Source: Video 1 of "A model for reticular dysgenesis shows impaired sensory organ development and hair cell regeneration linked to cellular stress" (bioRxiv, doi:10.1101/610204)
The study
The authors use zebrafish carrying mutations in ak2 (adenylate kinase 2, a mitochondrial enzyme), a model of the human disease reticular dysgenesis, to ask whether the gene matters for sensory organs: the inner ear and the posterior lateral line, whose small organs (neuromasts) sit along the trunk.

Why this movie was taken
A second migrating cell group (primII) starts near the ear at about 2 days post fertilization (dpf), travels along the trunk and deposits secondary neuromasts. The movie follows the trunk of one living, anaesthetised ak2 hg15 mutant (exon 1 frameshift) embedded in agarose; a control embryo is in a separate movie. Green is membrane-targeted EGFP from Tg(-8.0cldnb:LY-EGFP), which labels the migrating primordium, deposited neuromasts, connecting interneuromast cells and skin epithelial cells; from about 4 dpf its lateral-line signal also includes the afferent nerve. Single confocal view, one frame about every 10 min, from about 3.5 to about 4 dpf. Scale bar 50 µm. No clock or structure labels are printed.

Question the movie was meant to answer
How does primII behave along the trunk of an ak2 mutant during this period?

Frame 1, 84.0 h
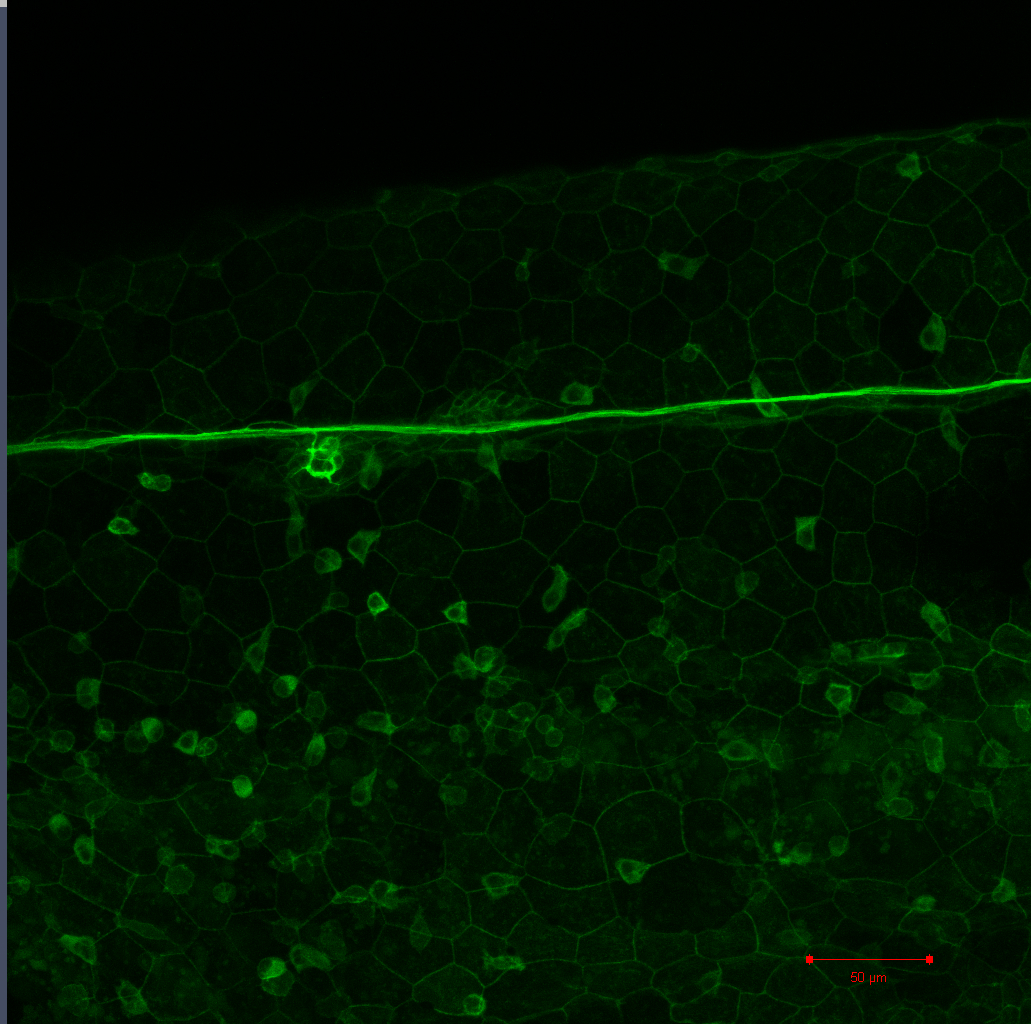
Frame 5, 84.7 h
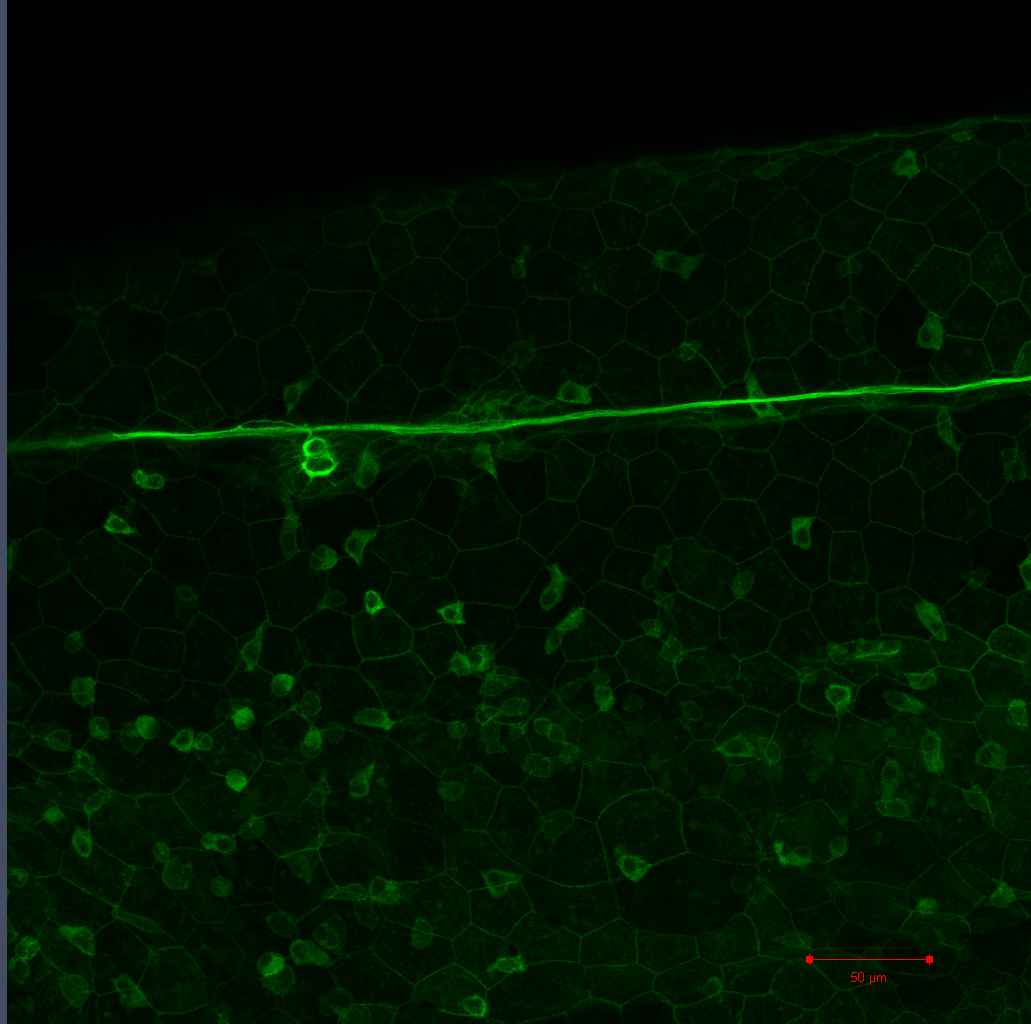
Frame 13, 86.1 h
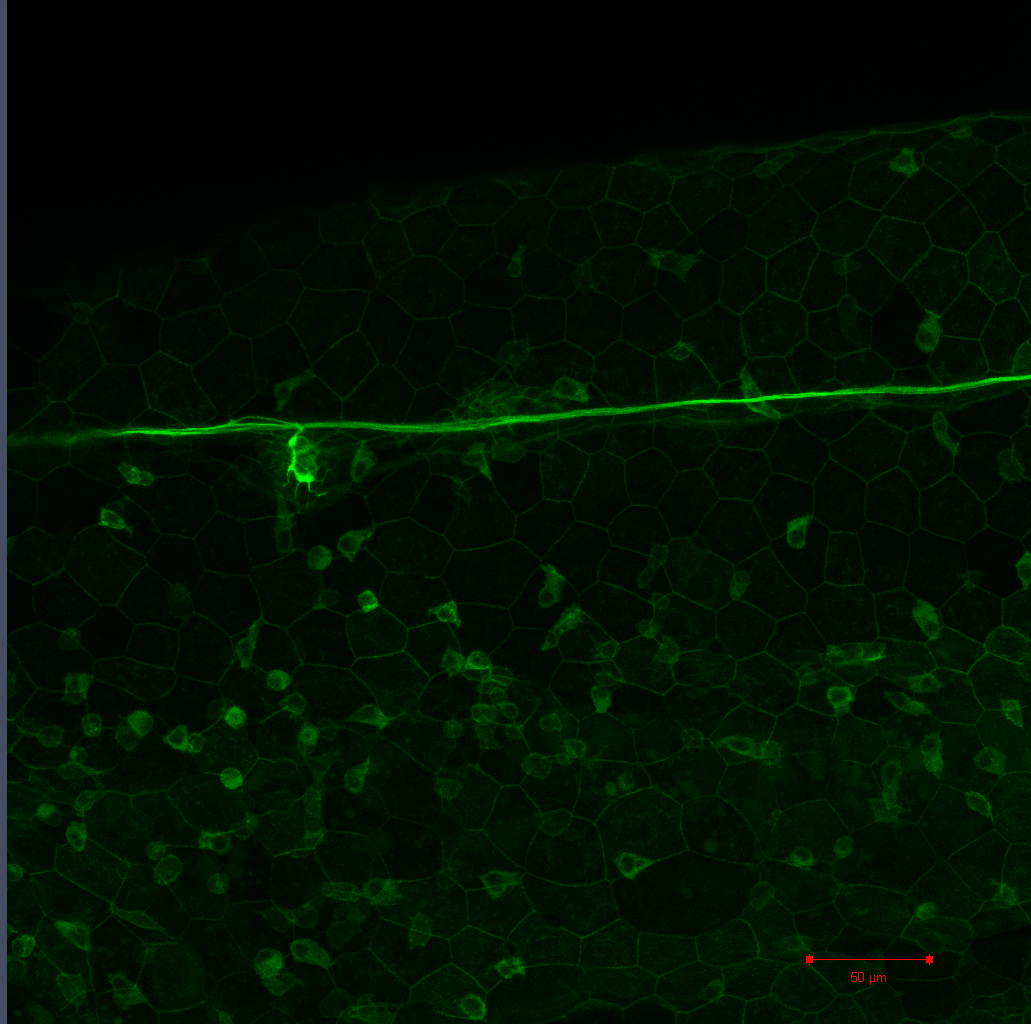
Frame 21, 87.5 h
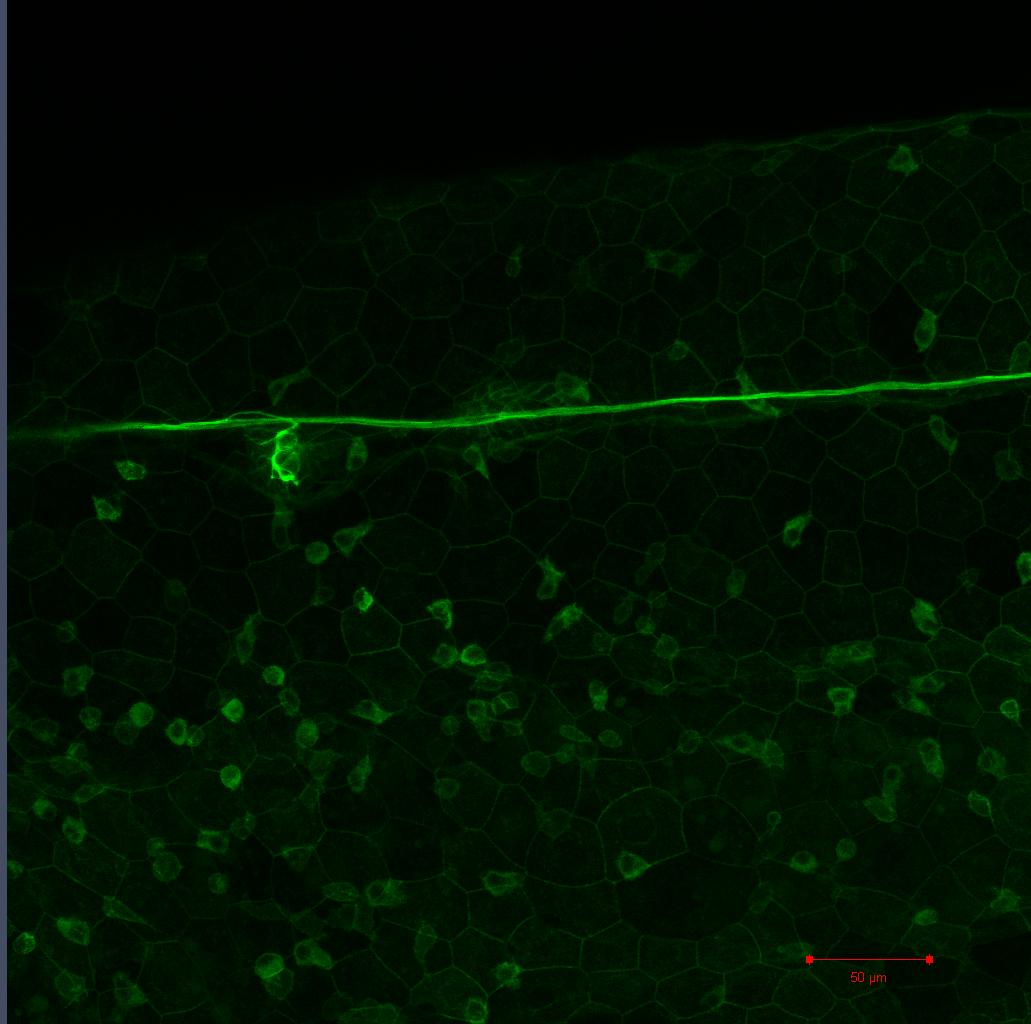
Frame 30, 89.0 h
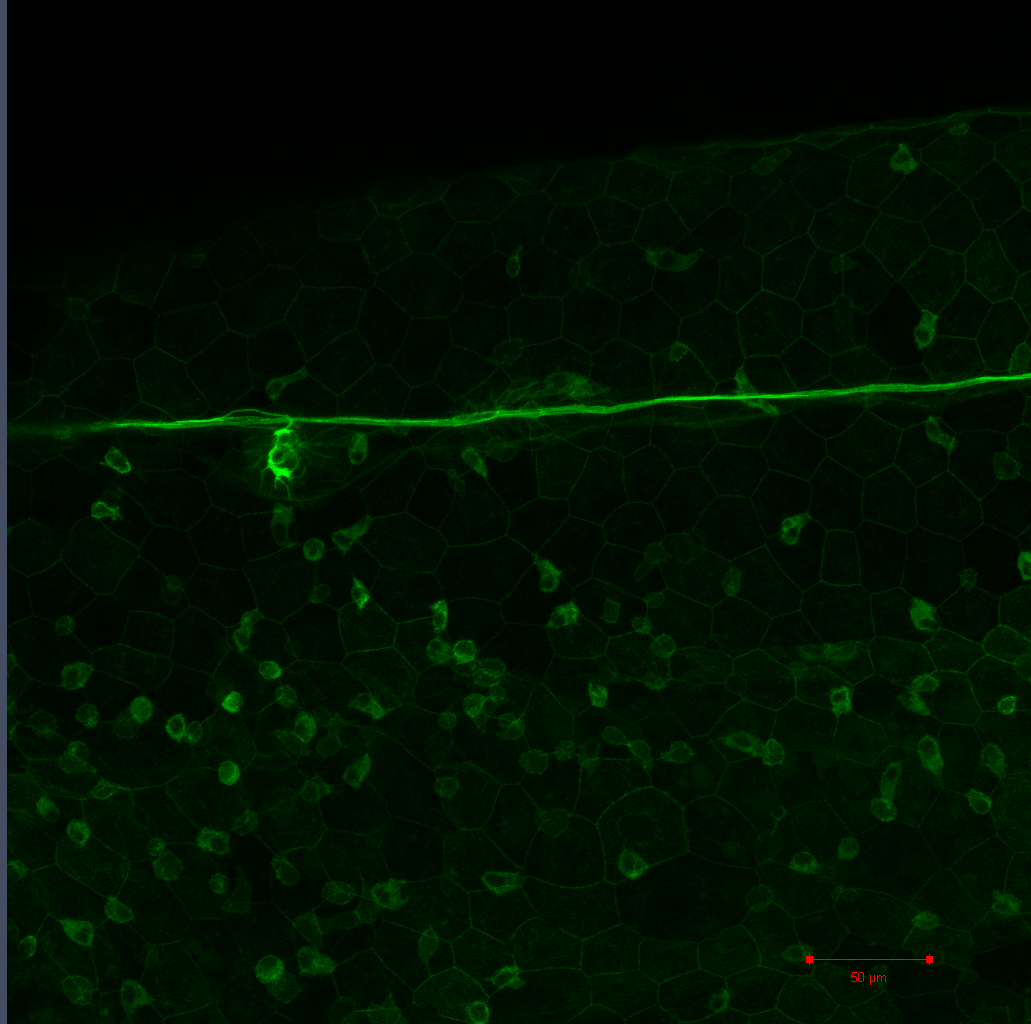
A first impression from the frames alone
Terminal repeatedly rims and releases rounded outlines within tens of minutes to hours. Seen: two closed loops at 84.7-84.9 h open by 86.1 h. The terminal forms a C around 87.5-88 h, rims outlines again at 89.0 h, cups one outline at 90.6-93 h, opens by 93.7 h, forms a brief ventral ring at 95.3 h, and is a kinked, twiggy process at 96.0 h. The trunk of the terminal and its stalk persist throughout. Inference: the arbor redistributes contact among hair cells, so wiring here is dynamic. Small focus changes could affect how complete each ring looks, but the stepwise sprouting with the cable still sharp favours real motility.

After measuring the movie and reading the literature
Nerve ending in fish sense organ keeps remodelling
In one mutant and one normal zebrafish, the nerve ending inside a young skin sense organ opens and rebuilds its loops around cell-sized outlines within minutes to hours, a restless probing that was already described in 2009.

What cannot be tested comes first. The film offers no z-stack, hair-cell marker or synaptic marker, so whether rings are closed in three dimensions, which cells they touch, and whether wiring changes all stay open.

What is seen is clear. The bright process hangs from the lateral-line nerve into the organ the paper labels LII.1, a secondary neuromast. For nine frames it forms two stacked rings. In one 10-min step, frames 9 to 10, the lower ring opens and stays open; twigs then sprout. It settles into a thick cup along the lower left of one rounded outline for about four hours, breaks up near frame 57, sends out a branch that closes a new, lower ring by frames 65-66, and opens again at 67. That is two clear openings and one re-closure in one terminal; the frame-30 rim is faint. Measured rim coverage falls from 0.81-1.00 to 0.56-0.69 at the first opening; the second was judged by eye.

Focus is an unlikely main cause, since Methods state that stacks were maximum-projected. After removing slow trends, arbor change is unrelated to six controls, including the nerve and both edges of the same neuromast. Some measurements go against this reading. Raw correlations with three controls are 0.46-0.59; one skin control was also at its lowest at step 9-10; the neuromast edge changed at 65-66; step 66-67 is not an unusual one for the arbor. Similarity over one step does not by itself separate arbor from every control, though over twelve steps it does.

The control film settles specificity as far as one animal can. Its LII.1 ending loses rings by frames 8-10 and 18-20, then builds a cluster lasting to frame 83. Ring opening thus occurs in 2 of 2 terminals. The outcomes differ, twiggy in the mutant and clustered in the control, but with one animal each this is a lead only. It would follow from the hair-cell loss and cell death already reported in mutants. The grey body inside the mutant cup also disperses late, so cell loss may contribute to the last opening.

The reader is therefore right that the ending moves, but redistribution of contacts among hair cells is inference; hair cells themselves also extend moving projections.

The source paper does not report it (Figs 2-6 and 9). The behaviour is known: Faucherre and colleagues filmed fast thin neurites with brief hair-cell contacts beside steadier bulged ones in 2009. Only finer time steps and the genotype are left as new.

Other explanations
1. Focus, tilt or stage disturbance. For: raw correlations, one skin control at its lowest at step 9-10, slow cable widening. Against: projections, cable unaffected, detrended independence, open shape persisting for over an hour. About 0.1 as main cause.
2. Cells move, rearrange or die and the ending follows. For: outlines drift relative to skin; the grey body in the cup disperses, a dark hole appears at 67-70 and a hazy round object at 66; the neuromast edge changes at 65-66; dying cells reported in or near mutant LII.1 (Fig. 6) and no Yo-PRO-1-positive LII.1 hair cells in hg14 (Fig. 2B). Against: at 9-10 a cell outline persists while its bright rim is lost; the control also opens rings. About 0.4 as a contributor, mainly late; untested for want of a marker.
3. Some twigs are hair-cell basal projections, which also extend and retract (PMC4441055). Against: brightness and continuity with the nerve-linked stalk. About 0.15 for some twigs.
4. An instability caused by loss of ak2. Against: the control's events. About 0.05; one animal per genotype cannot exclude a difference of degree.

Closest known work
PMC2637426 (Faucherre 2009, opened by keyword) is nearest: 3D time-lapse of single labelled afferents every 30 min for 10.5 h; thin neurites extend and retract rapidly with short-lived hair-cell contacts, bulged ones are steadier. Same: motile twigs with a steadier thick ending. Left as new: only 10-min steps, LII.1, an ak2 mutant and bulk membrane label, none of which adds a principle.
PMC4441055 (Dow 2015, opened): contacts with new hair cells begin transient and stabilise by about 15 h after mitosis; hair-cell projections are also dynamic.
PMC11318972 (Semaphorin7A 2024, opened): counts loops and bare terminals at 2-4 dpf and infers reorganisation from different larvae; in the passages read, loops are not followed individually.
PMC5997450 (Dow 2018, opened): electron-microscopy wiring maps.
PMC6955229 (published source, opened): no terminal dynamics found.
PMC8555980 and PMC9789251 (abstracts only): neurite or terminal retraction after damage.

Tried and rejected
Automatic loop counting (holes, ridges): missed rings visible by eye, so not used. First cable measures: box missed the cable, replaced in checks. First kymograph script returned nothing. One-step similarity as proof of motility: rejected because some controls score no higher. Single-plane focus change: unlikely given projections, though 3D closure stays untestable. Mutant specificity: rejected by the control. Control frames 84-98 excluded because signal collapses.

